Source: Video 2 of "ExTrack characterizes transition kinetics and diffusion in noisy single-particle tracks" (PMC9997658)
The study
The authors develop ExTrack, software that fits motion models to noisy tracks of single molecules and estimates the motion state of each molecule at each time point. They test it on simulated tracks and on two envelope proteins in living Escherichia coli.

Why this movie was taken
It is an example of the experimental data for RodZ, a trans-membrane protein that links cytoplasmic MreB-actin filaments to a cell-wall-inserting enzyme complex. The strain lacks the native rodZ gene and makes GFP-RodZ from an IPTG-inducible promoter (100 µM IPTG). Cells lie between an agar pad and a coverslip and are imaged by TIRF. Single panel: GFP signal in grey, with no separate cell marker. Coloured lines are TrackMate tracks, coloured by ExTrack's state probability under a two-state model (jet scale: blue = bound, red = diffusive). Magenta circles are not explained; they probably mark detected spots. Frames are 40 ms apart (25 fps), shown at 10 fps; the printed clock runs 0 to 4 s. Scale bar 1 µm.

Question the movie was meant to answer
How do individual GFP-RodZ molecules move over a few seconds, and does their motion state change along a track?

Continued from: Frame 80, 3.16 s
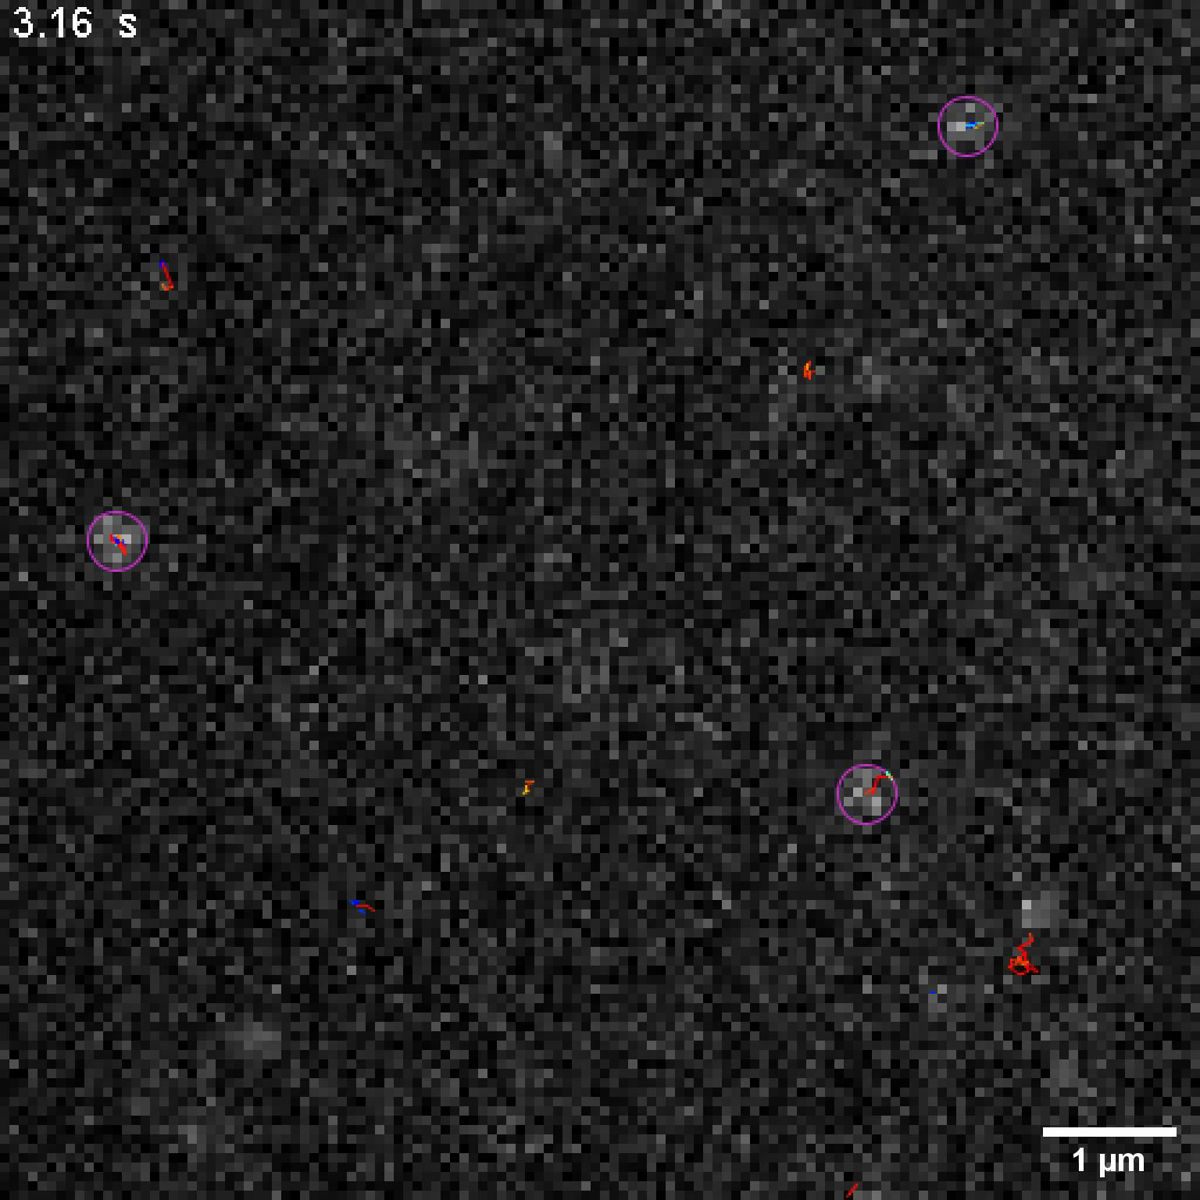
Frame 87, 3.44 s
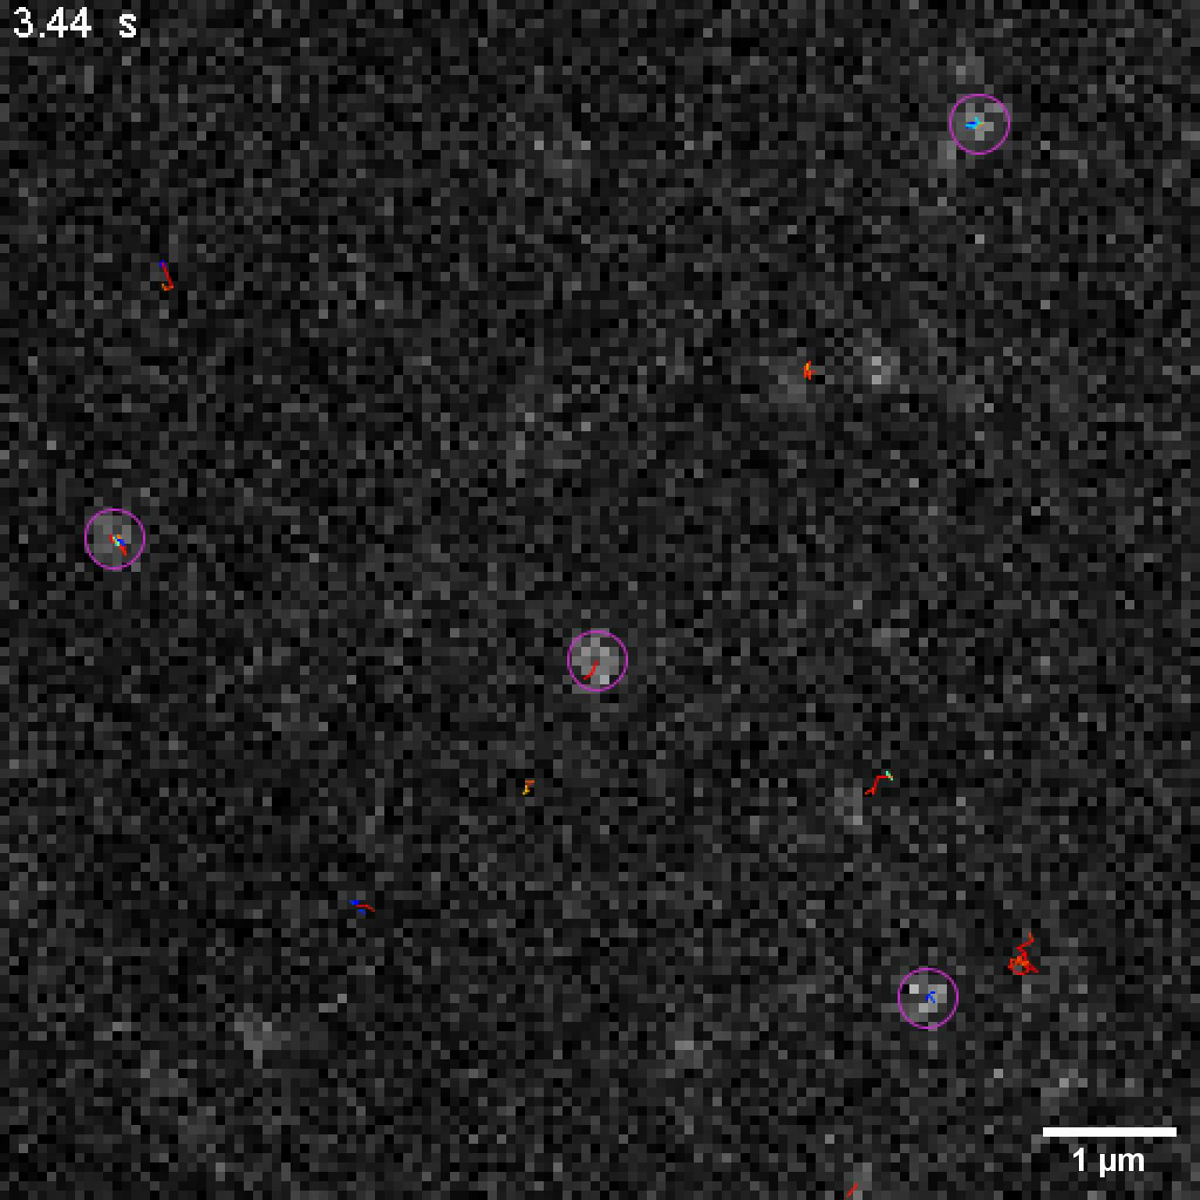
The neighbour in the lower-right pair now looks firmly held, strengthening the thin evidence at 2.84 s. It is detected at 3.24 s, dark at 3.28 s, back at 3.32 s and bright from 3.36 s, always within about 60 nm of its 2.84 s position and bound-scored. That fits a blinking GFP on a RodZ anchored in a slow complex, probably the MreB-wall-synthesis one.

A central RodZ behaves differently, shifting about 65-95 nm per frame in one direction from 3.36 to 3.44 s, scored diffusive. Two steps cannot distinguish free diffusion from looser tethering, and nearby signal at 3.24 and 3.32 s suggests it was already there.

The lower-right RodZ that left its old area did not keep advancing: it stayed faintly near its 3.16 s position until 3.24 s, then vanished. The molecule above the pair likewise dimmed and remained within about 0.15 µm, so its wandering was limited. The left RodZ still holds within a few tens of nanometres.

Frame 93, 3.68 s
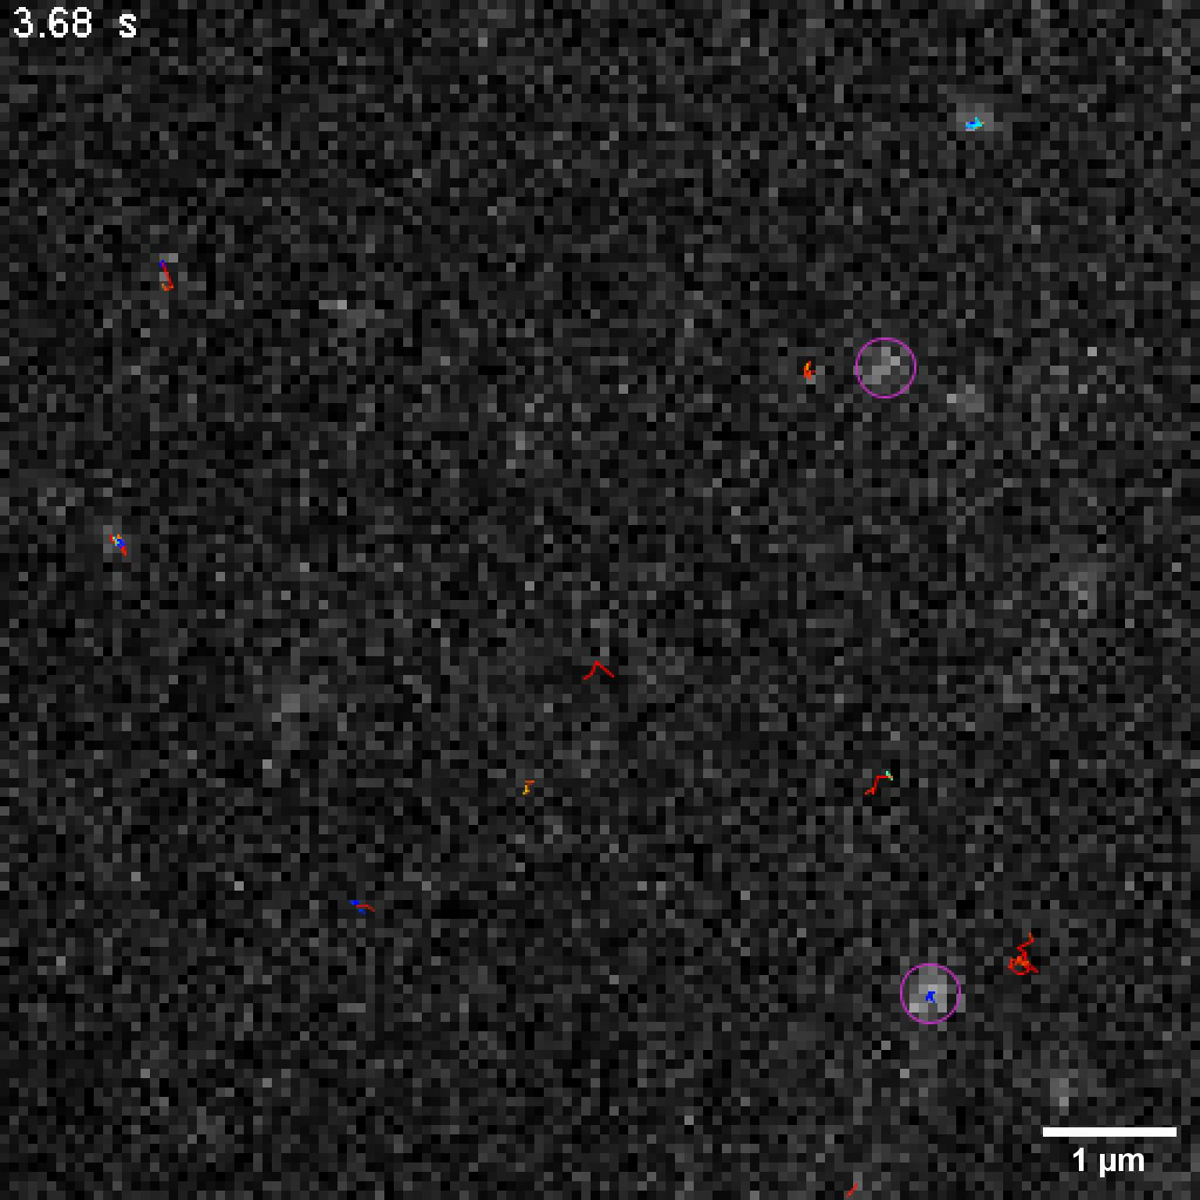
The central RodZ now looks more like a wandering molecule than one moving in a set direction, so its straight run up to 3.44 s was probably chance. It takes a step of about 170 nm by 3.48 s and turns sharply, still scored diffusive. A dim, spread-out patch then appears about 0.2 µm away, faint until 3.56 s and gone by 3.60 s. That fits diffusion blurring or defocusing the molecule before loss, but bleaching remains possible.

By contrast, the neighbour in the lower-right pair stays within about 50 nm through a dim frame at 3.52 s and remains bound-scored, as expected for RodZ anchored in a slow complex. The left and upper-right molecules also flicker in place, the latter dark at 3.56-3.60 s, favouring blinking over release.

Above centre, detection jumps about 0.75 µm between 3.64 and 3.68 s. Both sites were lit together at 3.64 s, so these are probably two RodZ molecules, not one leaping.

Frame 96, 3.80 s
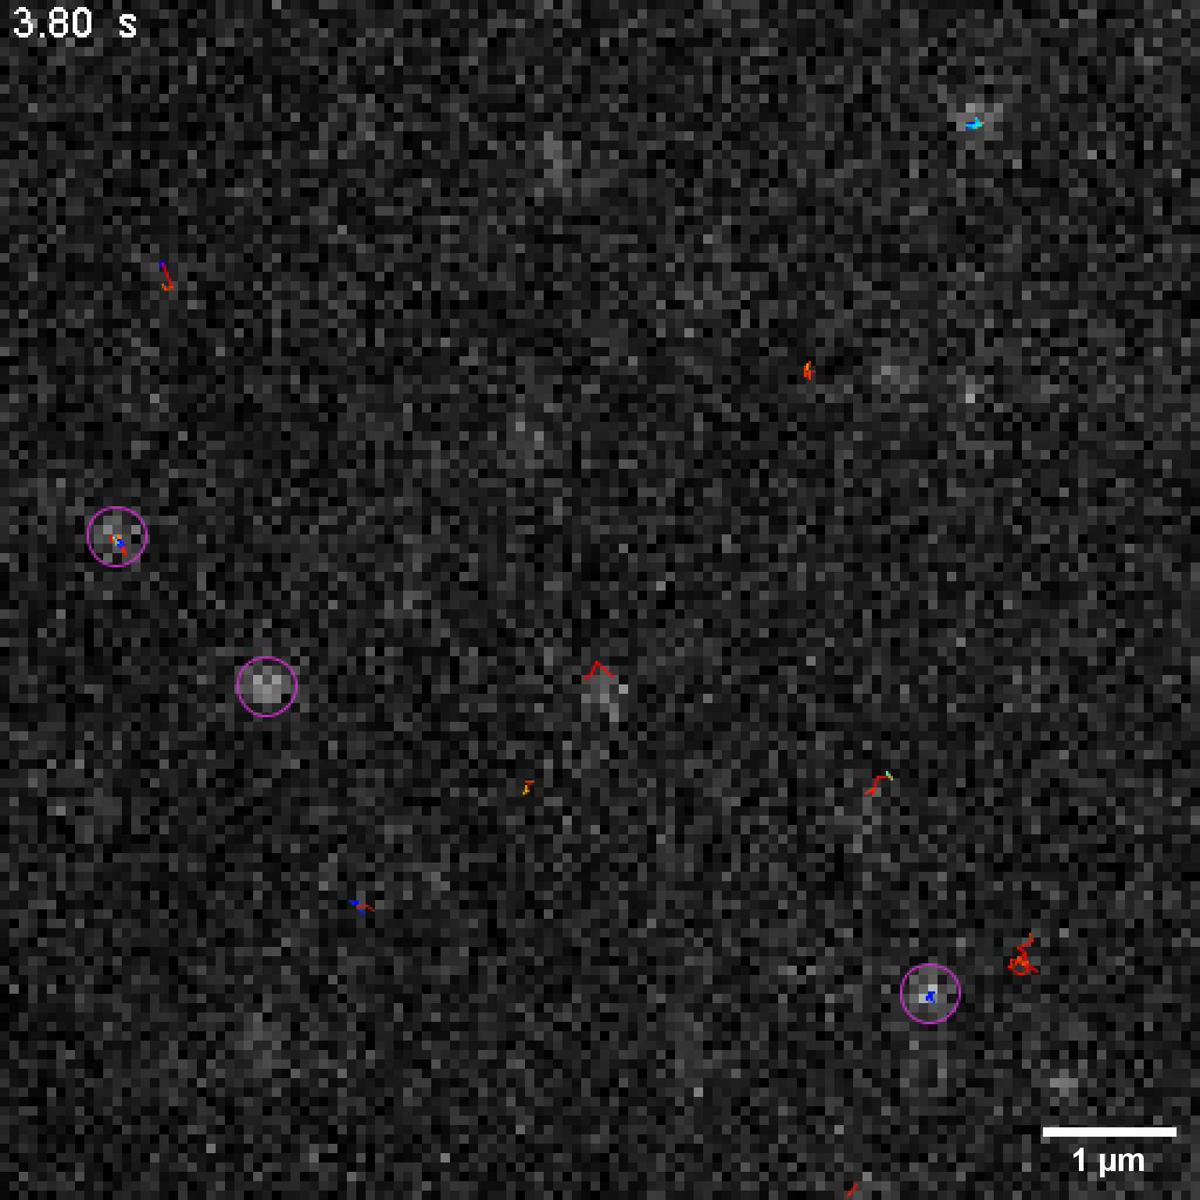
A RodZ molecule at mid-left, close to the left one, seems to settle. It is a dim, spread-out patch at 3.68 s, shifts about 0.15 µm by 3.72 s, then sharpens and brightens, moving only about 20-50 nm per frame to 3.80 s. That could be a diffusing RodZ being captured, perhaps by the MreB-wall-synthesis machinery. However, its first position is poorly defined, refocusing could also sharpen it, and it has no ExTrack-scored track yet.

The bound-scored neighbour in the lower-right pair nearly vanishes at 3.72 s, recovers by 3.76 s and is bright at 3.80 s at the same site, as expected for blinking GFP on an anchored RodZ. The left and upper-right molecules are also redetected within about 50-80 nm of their tracks.

Faint signal has returned about 0.1 µm from the central molecule's old track. A single-frame flash at 3.76 s also lies within about 30 nm of where the mobile lower-right RodZ was last seen at 3.24 s. Both weaken the case for bleaching and suggest those molecules stayed local, unless other RodZ molecules have arrived.

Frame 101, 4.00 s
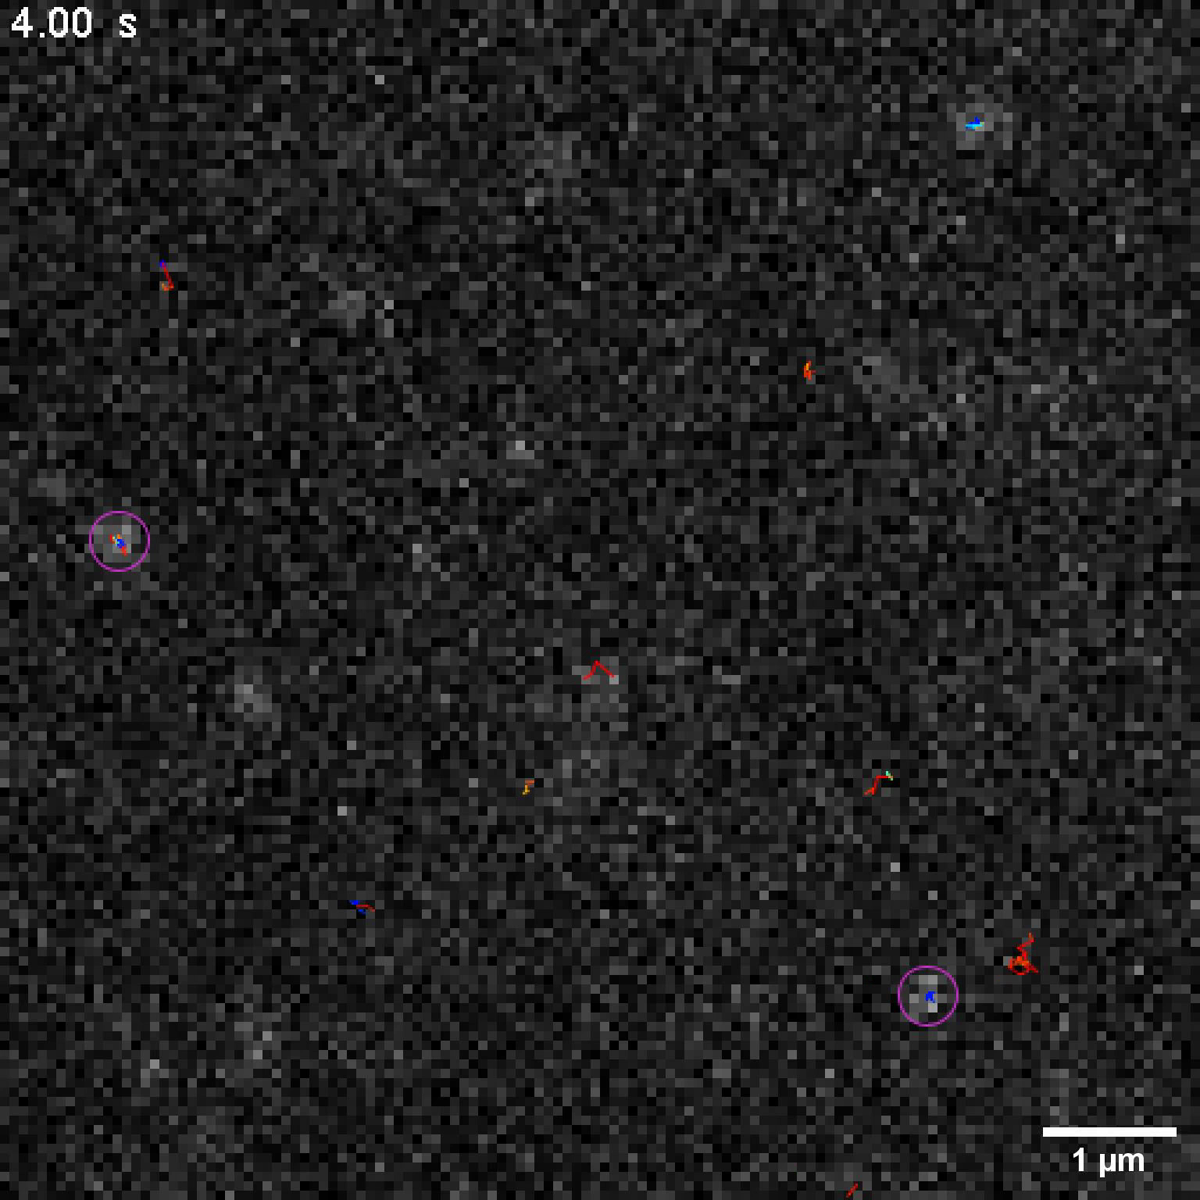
The RodZ molecule at mid-left did not stay settled, so the capture I suggested at 3.80 s now looks doubtful. It dims at 3.84 s, is detected about 0.1 µm away at 3.88 s, fades to a weak haze at 3.92 s, then returns dim and spread out, by 4.00 s about 0.2 µm from its 3.88 s position. Local diffusion or a loose tether fits better than firm anchoring, though noise and defocus blur these positions.

By contrast, the left and upper-right RodZ molecules end the movie within about 50 nm of their first sites despite missed detections, and the upper-right track is now more firmly bound-scored. The neighbour in the lower-right pair fades at 3.88 s and is bright again in place by 3.92 s, still bound-scored. Its site has crept, though: it now lies about 0.1 µm from where it began, displaced in one direction at roughly 25-30 nm/s, while the left site shows no drift. That speed is what other work reports for active wall-synthesis complexes (PMC7089770), so this RodZ may ride in a moving one while the left one sits in a stalled one. Successive RodZ molecules at slightly different sites could mimic the creep.

Over 4 s, RodZ thus shows held and locally mobile behaviour. Changes within a track are suggested by the scores, but gaps and localization error leave no single switch secure.

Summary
RodZ spans the inner membrane and links MreB filaments to wall-inserting enzymes, so a bound molecule should hold its site or creep while a free one wanders.

The left RodZ kept its site from 0.08 to 4.00 s, apart from brief excursions of about 100-150 nm at 2.16-2.32 s and near 2.88 s; its displacement, about 45 nm, did not grow with time and is probably mostly localization error. The upper-right RodZ occupied one site at 0.00 and 4.00 s, with a long, mostly dim interval between 0.76 and 2.9 s. The lower-right neighbour was bound-scored and blinked in place, yet its site crept about 0.1 µm in one direction over the movie.

Others moved. The lower-right RodZ stayed within roughly 0.2 µm, diffusive-scored, up to 1.48 s, was dark for most of 1.8-2.4 s, then shifted outward at 3.12-3.16 s. A central RodZ stepped 65-170 nm per frame at 3.36-3.48 s. The lower-left RodZ went from diffusive-scored (0.76-0.88 s) to mostly bound-scored (by 2.08 s), then went dark after 2.20 s.

Many signals flickered in place, as expected for GFP blinking or focus changes, so most disappearances cannot be read as release. Neither MreB nor cell outlines were visible.

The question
The movie answers partly. It shows clearly that RodZ molecules differ in mobility: the left site is nearly fixed (0.88, 2.08, 4.00 s), whereas the lower-right molecule's displacement grows with time as in slow diffusion, at about 0.01-0.02 µm²/s (0.52-1.48 and 2.60-3.12 s), and the central one makes long steps (3.36-3.48 s).

State changes within a track are suggested but not secure. The best candidates are the lower-left RodZ slowing between 0.88 and 2.08 s and the upper-left one shifting about 0.2 µm at 3.04 s. Both involve detection gaps, and the upper-left one landed near a spot already seen at 2.08-2.12 s, so another RodZ could be involved; localization error also alters short-track scores. Fast molecules are probably missed, so the proportions bound and diffusive cannot be judged.

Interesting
1. Two bound-scored RodZ behave differently. The left site shows no drift above about 5 nm/s, while the lower-right neighbour creeps at about 25-30 nm/s, within the 10-40 nm/s of active complexes; other work finds that bound PBP2 likewise splits into immobile and persistently moving molecules (PMC7089770). The left RodZ may sit in an inactive complex and the neighbour in an active one. Confidence is low to moderate, because successive molecules at nearby sites could mimic drift. Longer, slower imaging with labelled MreB, with and without mecillinam or A22, would test this.

2. Several diffusive-scored RodZ stay within 0.1-0.2 µm for many frames, which could mean a third, tethered or confined state. Confidence is low: slow diffusion explains the lower-right molecule equally well, and the above-centre one barely exceeds localization error. Three-state fits, fixed-cell controls and RodZ lacking its MreB-binding domain would help.

3. RodZ signal returned almost exactly to the upper-left site at 3.00 s, after a spot had appeared about 0.25 µm away at 2.08-2.12 s. One RodZ may hop between nearby holding places, or the site may recruit RodZ repeatedly. Confidence is low. Brighter, non-blinking dyes at sparse labelling, with outlined cells, could separate these.

